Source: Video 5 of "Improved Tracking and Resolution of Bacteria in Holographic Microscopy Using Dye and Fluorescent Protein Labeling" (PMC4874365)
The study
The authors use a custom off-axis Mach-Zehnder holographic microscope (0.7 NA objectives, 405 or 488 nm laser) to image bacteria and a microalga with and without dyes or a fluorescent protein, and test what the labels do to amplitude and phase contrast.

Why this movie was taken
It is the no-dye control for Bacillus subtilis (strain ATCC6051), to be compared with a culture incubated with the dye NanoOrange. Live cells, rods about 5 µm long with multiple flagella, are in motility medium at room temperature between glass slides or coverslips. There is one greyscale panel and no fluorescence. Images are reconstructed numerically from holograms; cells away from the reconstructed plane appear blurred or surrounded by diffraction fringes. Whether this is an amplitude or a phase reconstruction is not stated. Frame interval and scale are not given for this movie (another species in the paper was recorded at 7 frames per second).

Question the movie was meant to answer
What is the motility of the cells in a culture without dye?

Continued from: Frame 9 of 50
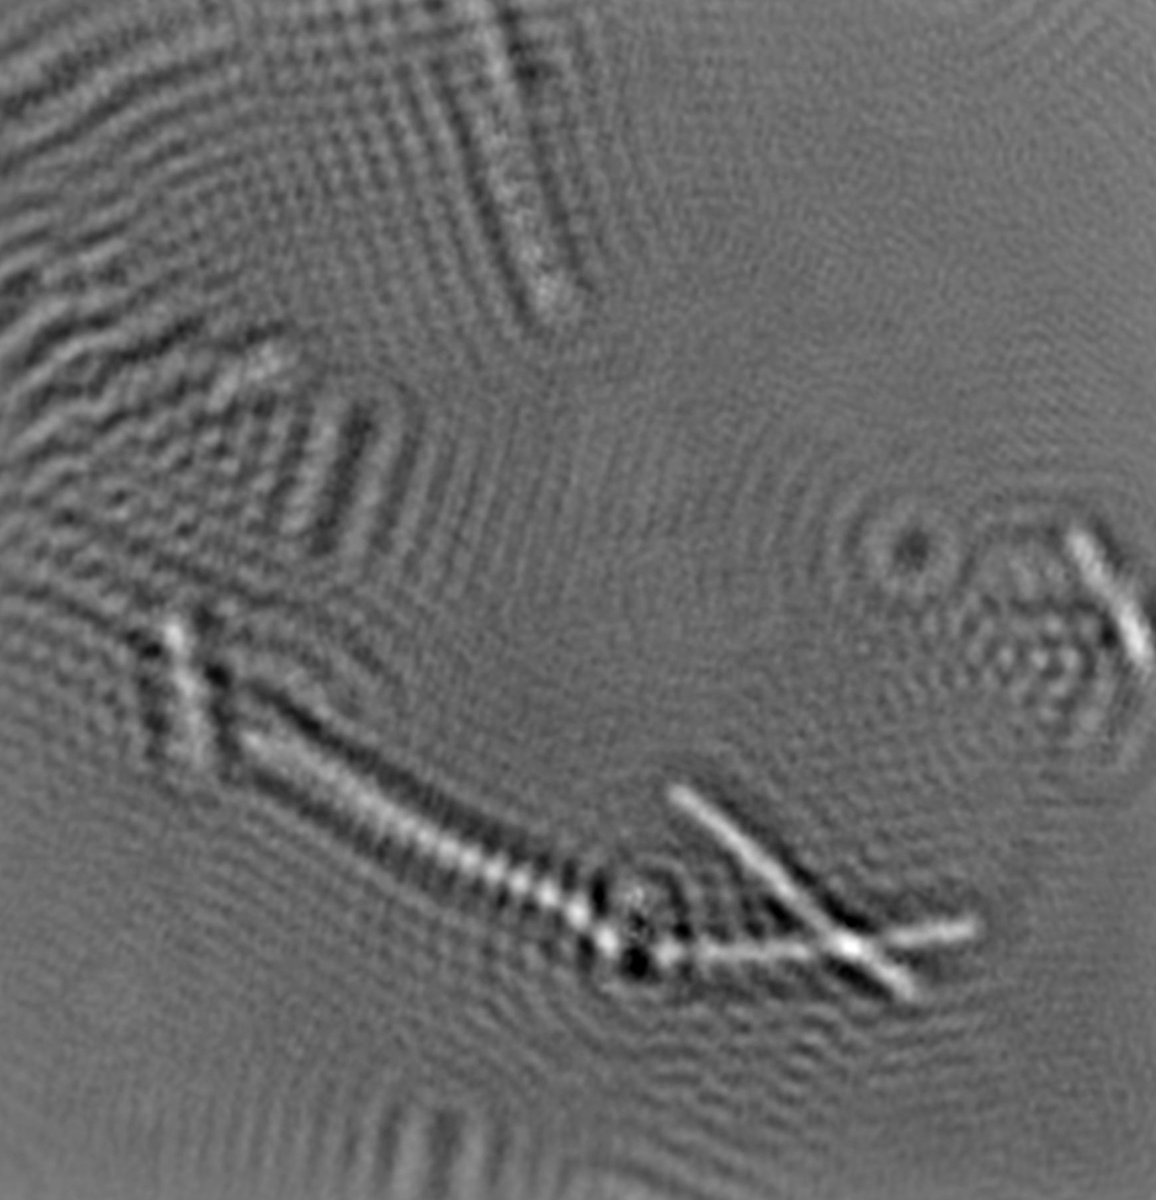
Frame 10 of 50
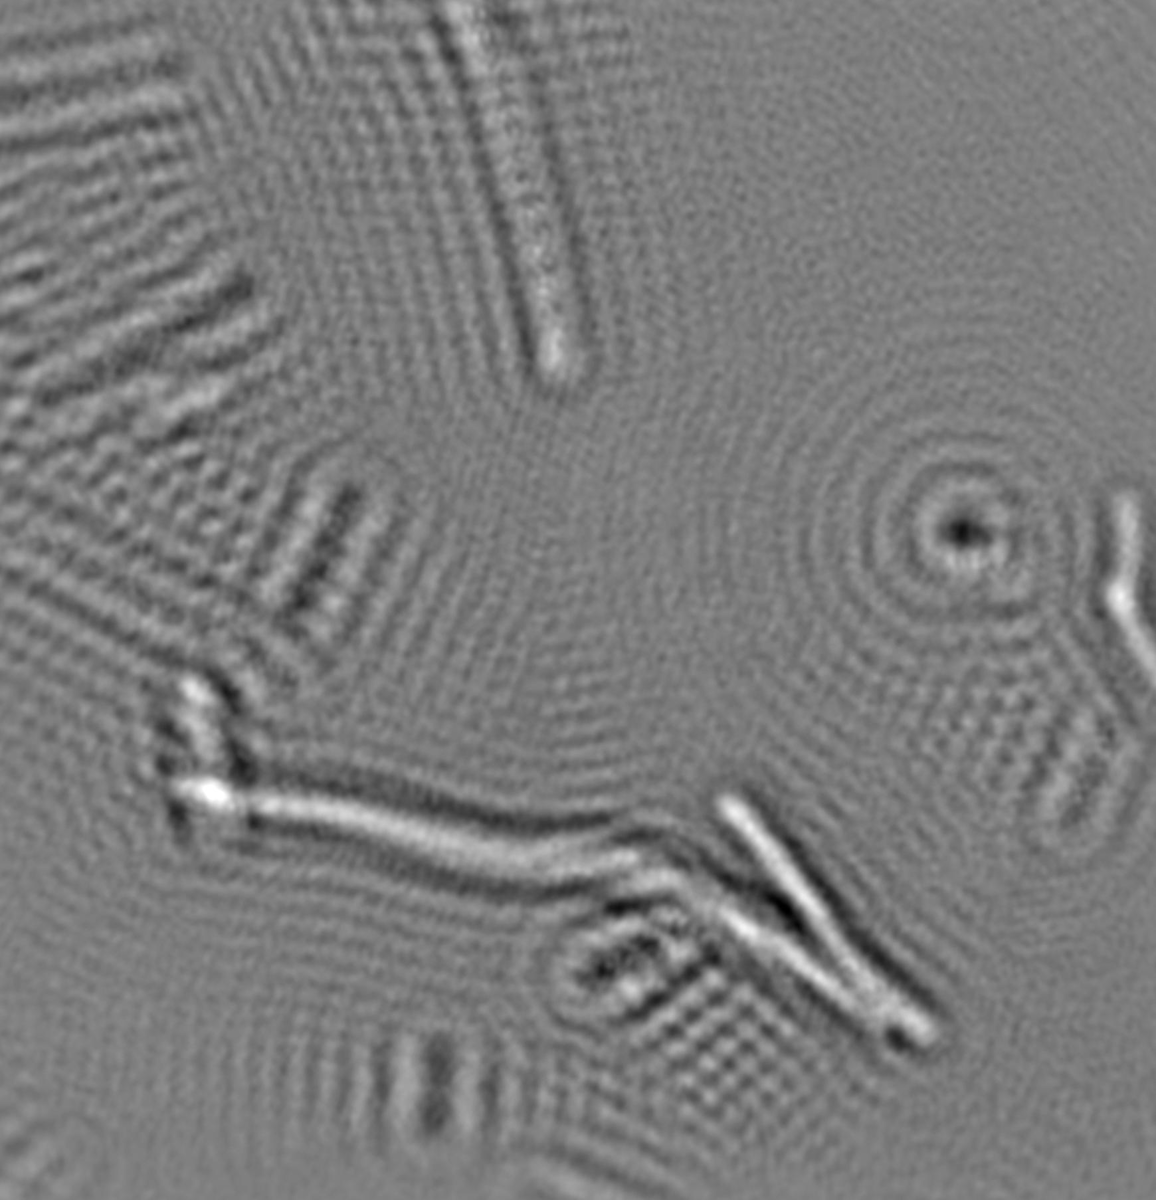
The chain's kink has flipped back to the side it occupied before the last half-turn, while the chain slides on with the same end leading. The bend stays a little over half the body length behind that end, so a fixed kink carried around by body roll remains the best reading, probably counter-rotation against the flagella. The beads along the leading half are gone now that the kink has swung clear of the compact cell, supporting interference rather than septa.

That compact cell now projects as a short, defocused rod, so it has probably tilted partly back toward the plane. The central rod keeps running but turns several degrees away from the chain's mean axis, which weakens my suggestion of alignment; the chain's trailing half swung alongside it instead.

The right-edge rod now shows a clear bend, perhaps two joined cells rolling their kinked junction into view, though flexing or overlap could look similar. The upper long body continues lengthwise, the travelling ringed cell advances by its usual step, and blurred short rods travel in opposing directions, again indicating self-propulsion rather than bulk flow.

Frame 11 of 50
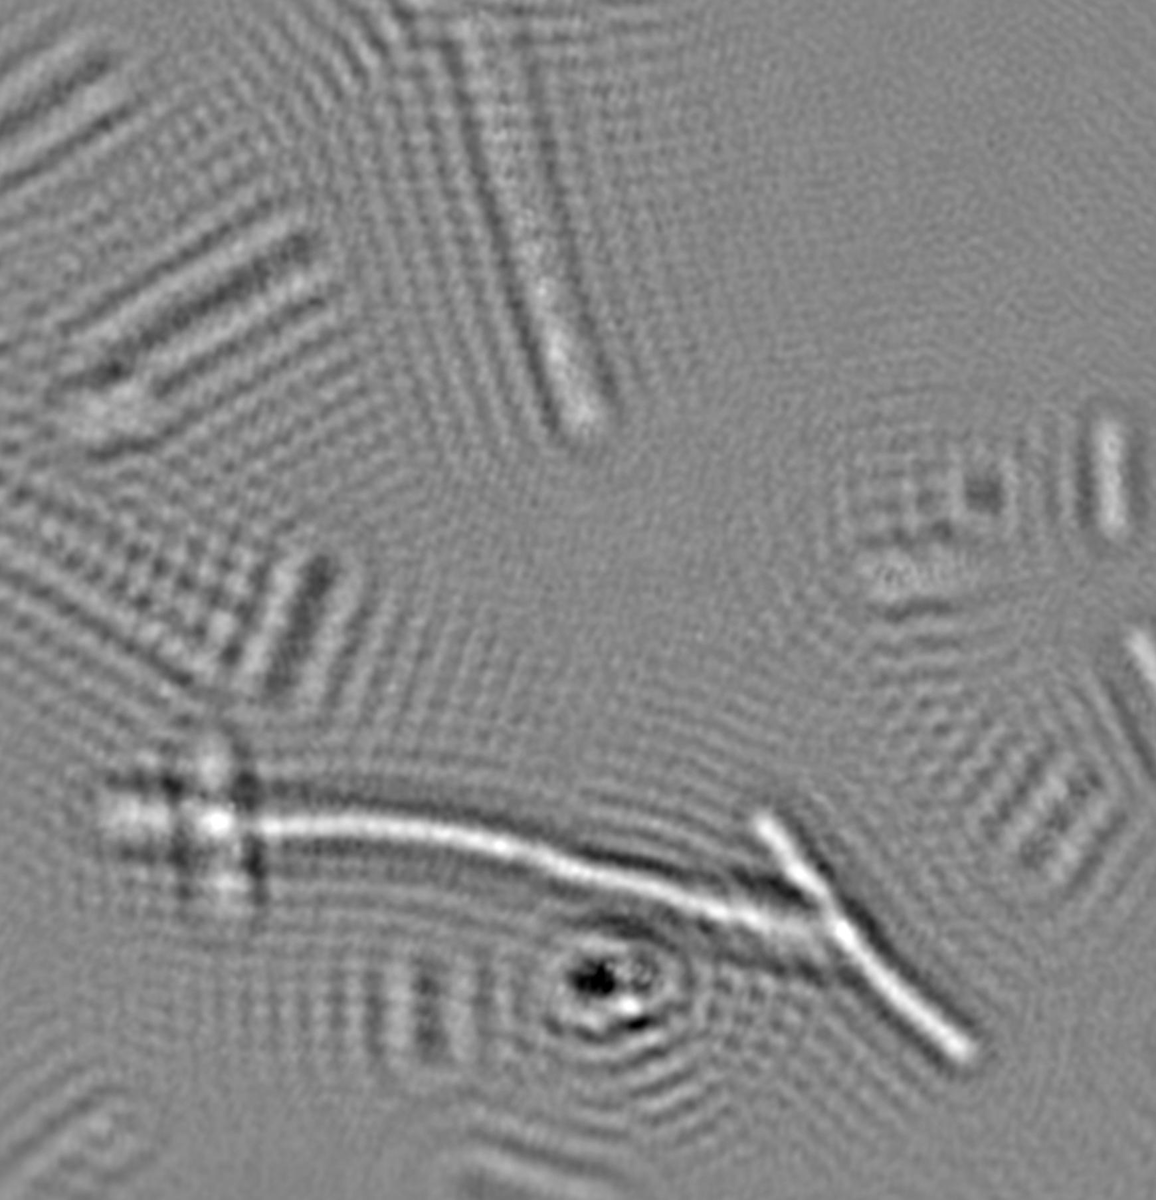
The bent body at the right edge has come apart into two short rods with a clear gap between them, so these are probably separate swimmers that had lain end to end in projection. That corrects my suggestion of joined cells with a kinked junction; a daughter pair snapping apart is possible, but no septum or link was ever resolved.

The chain swims on with the same end leading, and now looks much straighter. Its kink has almost vanished in projection and the trailing end blurs, as expected if body roll has carried the bend toward the viewing axis. A short rod crosses the leading part without visibly deflecting it, suggesting separate depths.

The compact cell is nearly end-on again beside the chain, so its tilt back toward the plane did not last. Repeated tipping with little travel suggests wobbling, perhaps with one pole held at the glass. The central rod, upper long body and blurred short rods keep moving lengthwise in differing directions, so runs persist.

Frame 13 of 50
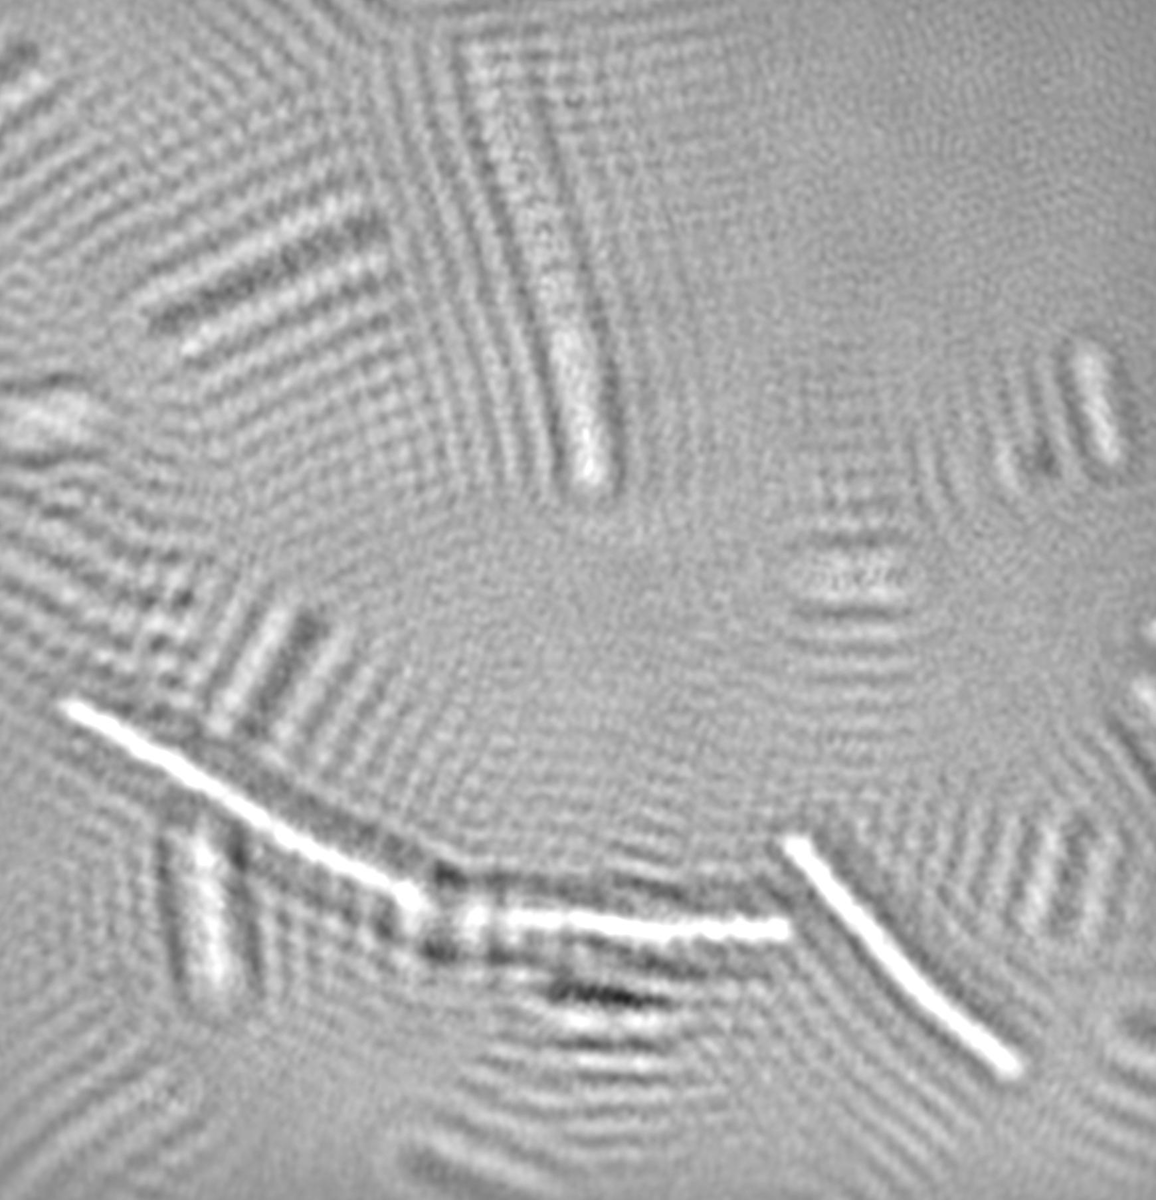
The chain keeps rolling as it swims, and its kink has returned to full view. Nearly straight two frames ago, it now bends by about 25 degrees, with both halves sharp and swung in opposite senses, while the same end still leads. This fits a fixed bend carried from the viewing axis into the focal plane, probably by body counter-rotation against the flagella, better than active flexing. The dim, beaded stretch at the kink need not mean separation: a defocused short rod that lay beneath that region has probably moved across it, and its fringes would interrupt the outline.

Another short rod has finished crossing near the chain's leading end, going the opposite way. The central rod has slid clear of the trailing end, and the upper long body and the other blurred rods also advance lengthwise, so runs continue. The compact cell again projects as a short rod after lying nearly end-on, with little travel; this repeated tipping strengthens the case for wobbling, though pole attachment remains a guess.

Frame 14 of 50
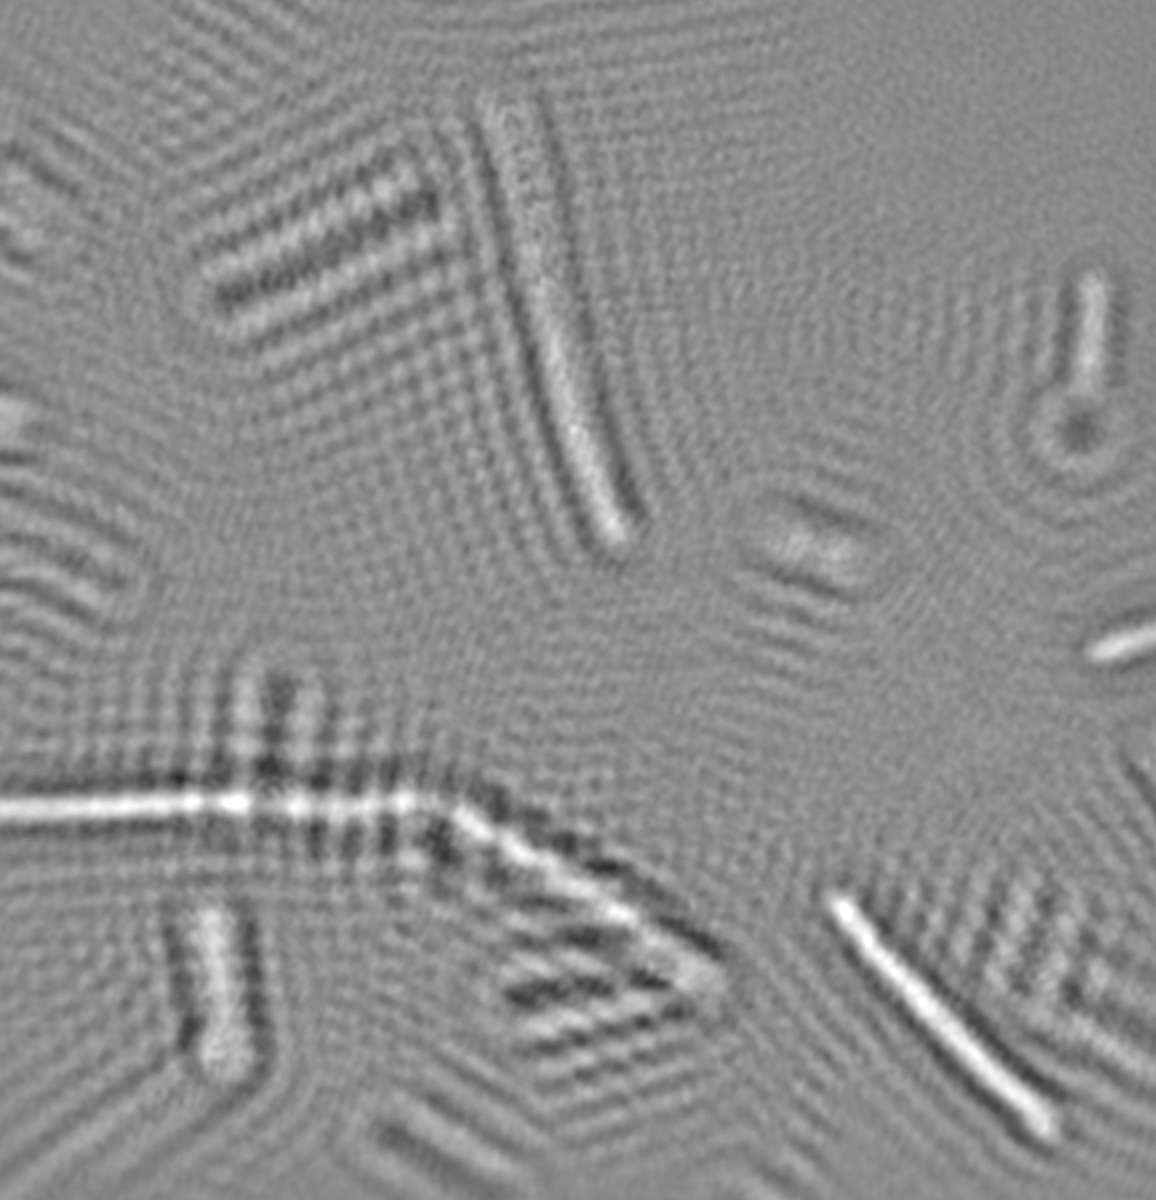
The chain's body has rolled again: its kink has flipped to the opposite side of the body axis in one frame, while the same end leads and reaches the edge of the field. Bend position and trailing-half length change little and the trailing tip blurs, all consistent with about half a turn of a fixed bend, though flexing at a joint is not excluded. A faint stretch persists at the kink, but the defocused rod crossing there should still lie across it, so fringe overlap is likelier than a junction between cells; the two halves still travel together.

The central rod continues the opposite way and loses its slight bow, perhaps because it rolls too. The upper long body shows both ends and advances along its length, turning a few degrees. The defocused rod below the chain swims away from it by about half a body length. Several other blurred rods swing by roughly 15 to 30 degrees, from wobble or tumbling. The ringed spot near the right edge is the compact cell that left the central rod's tip, still keeping its heading after about three and a half short-rod lengths of travel. Swimming therefore continues in three dimensions.

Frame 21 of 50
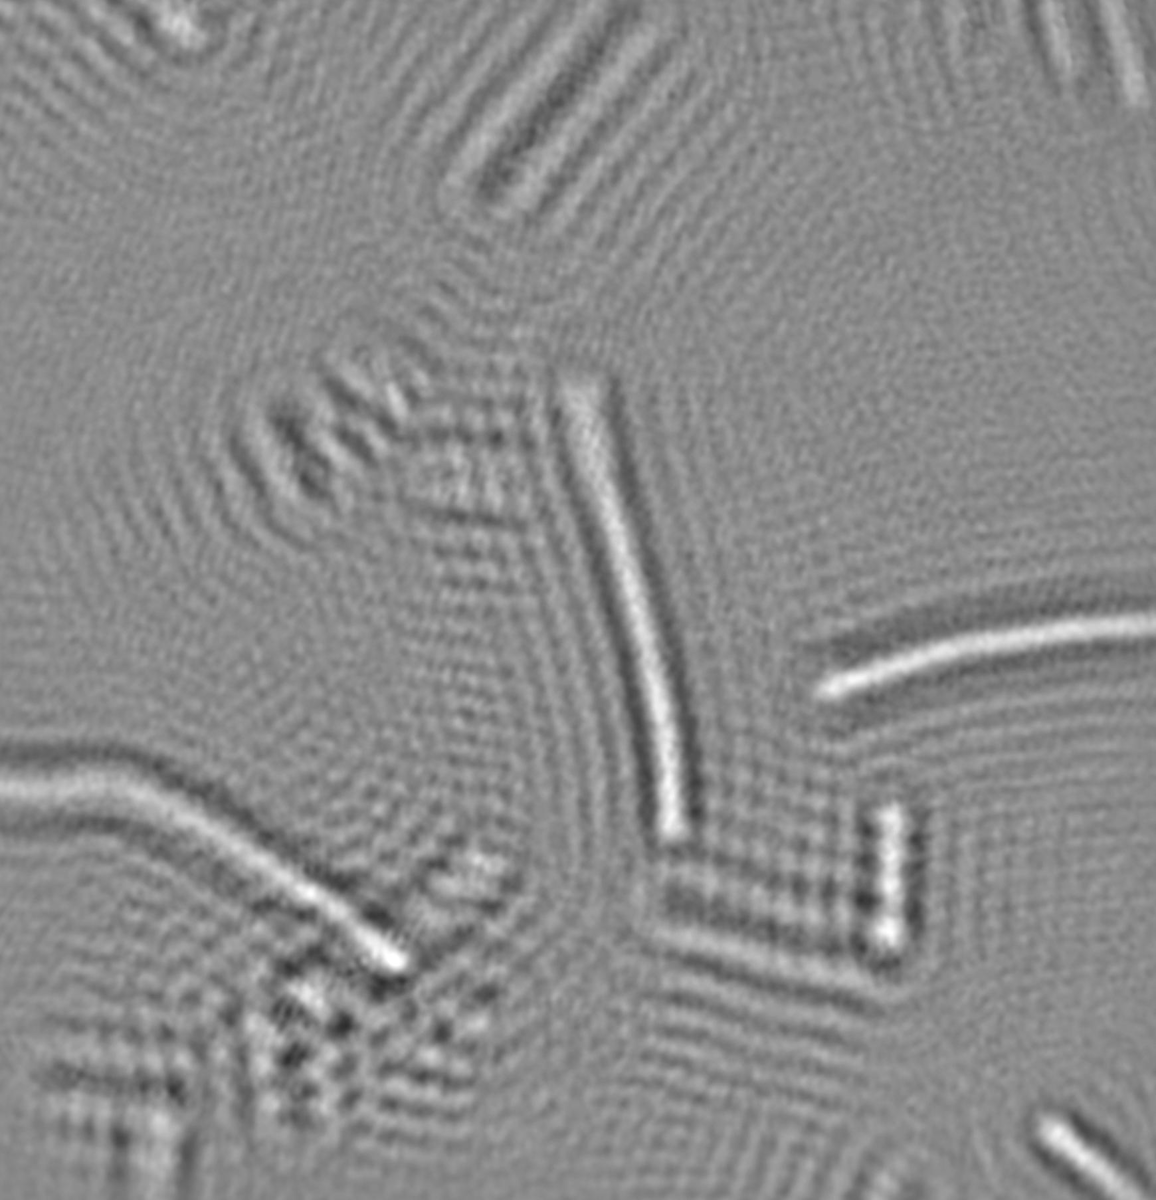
Rolling, bent bodies now look like a shared feature of the long swimmers rather than a quirk of one chain. The chain keeps leaving lengthwise while its kink alternates between sides, passing once through a nearly straight view, yet the trailing part keeps roughly the same length. The upper long body slides between its neighbours with its bow reversing, and a long body entering from the right advances tip first as its curvature also flips. Fixed bends turned by counter-rotation against flagella would explain all three; flexing is less likely, and sampling may hide extra turns. The chain's outline is now continuous at the kink, and the defocused rod that lay there has emerged on the far side, so the earlier faint stretch was probably fringe overlap rather than a junction.

A short rod swims up past the departing central rod and comes into focus, showing movement through depth. The defocused rod at upper left turns steadily by about 20 degrees while advancing, more like a curved run than an abrupt tumble. Undyed cells thus sustain propulsion across body lengths.

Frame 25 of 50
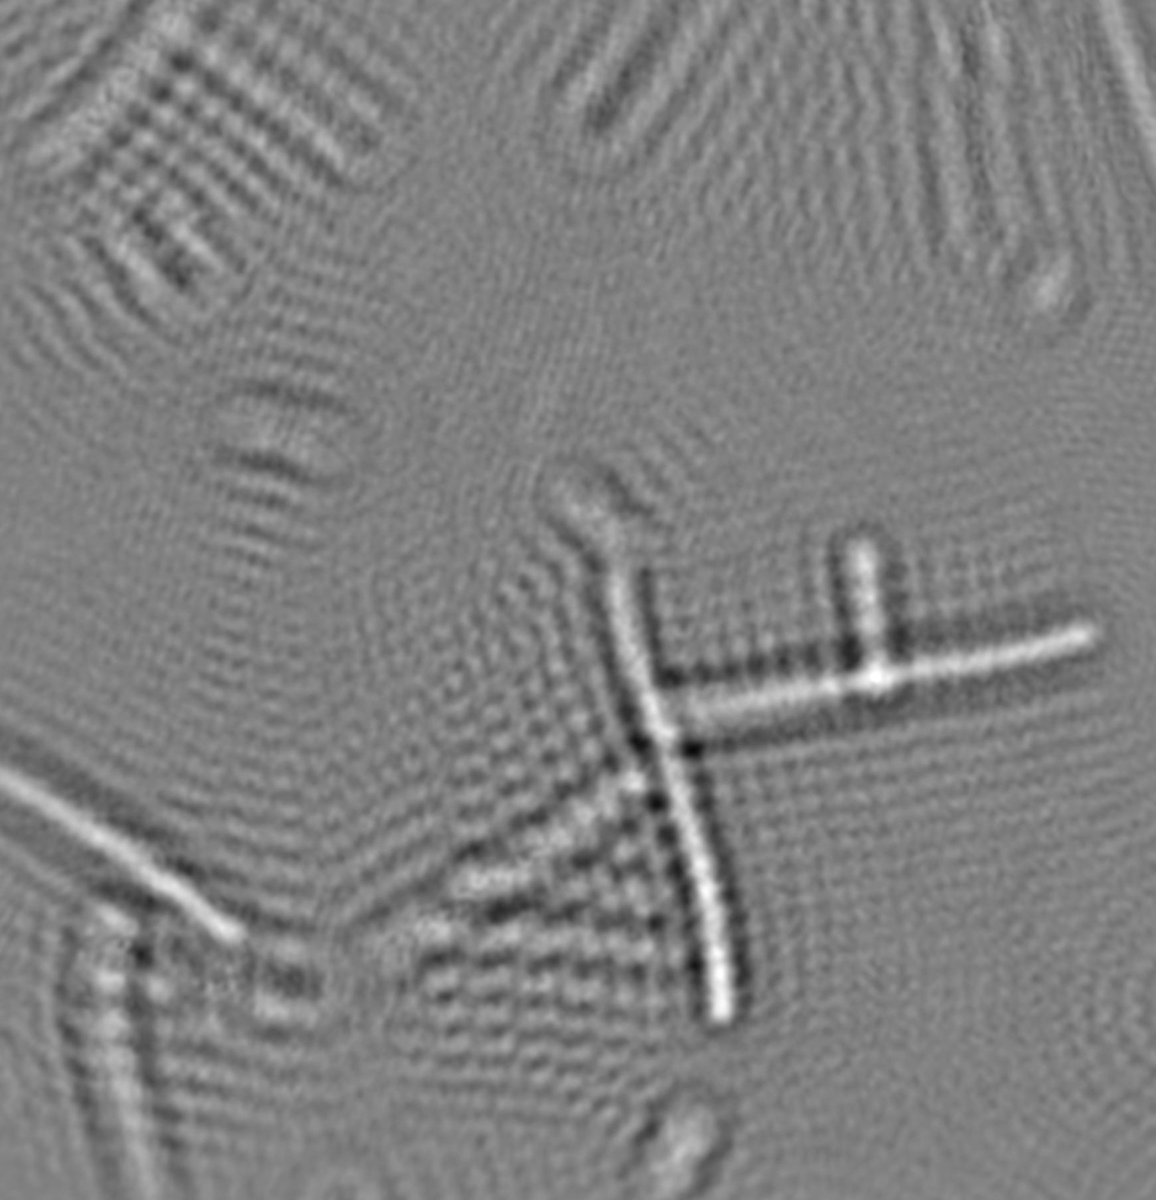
The swimmers keep running through a three-dimensional crowd, passing above or below one another rather than colliding. The short rod travels about two body lengths, crossing the long body from the right with little change of heading. That body keeps its course as its leading end reaches the central long swimmer, which slides the other way along its axis. Its leading end blurred while its rear stayed sharp, so it is probably tilted in depth. With both ends now visible, it spans about three short-rod lengths and could be a short chain.

Rolling still explains the changing shapes. The departing chain's trailing part swings by about 30 degrees and back, while the central body loses and regains its bow.

The short rod outpaces the long bodies in projection, but one rod and unknown tilt cannot show that length slows swimming. Blurred rods scatter in several directions, again against bulk flow.

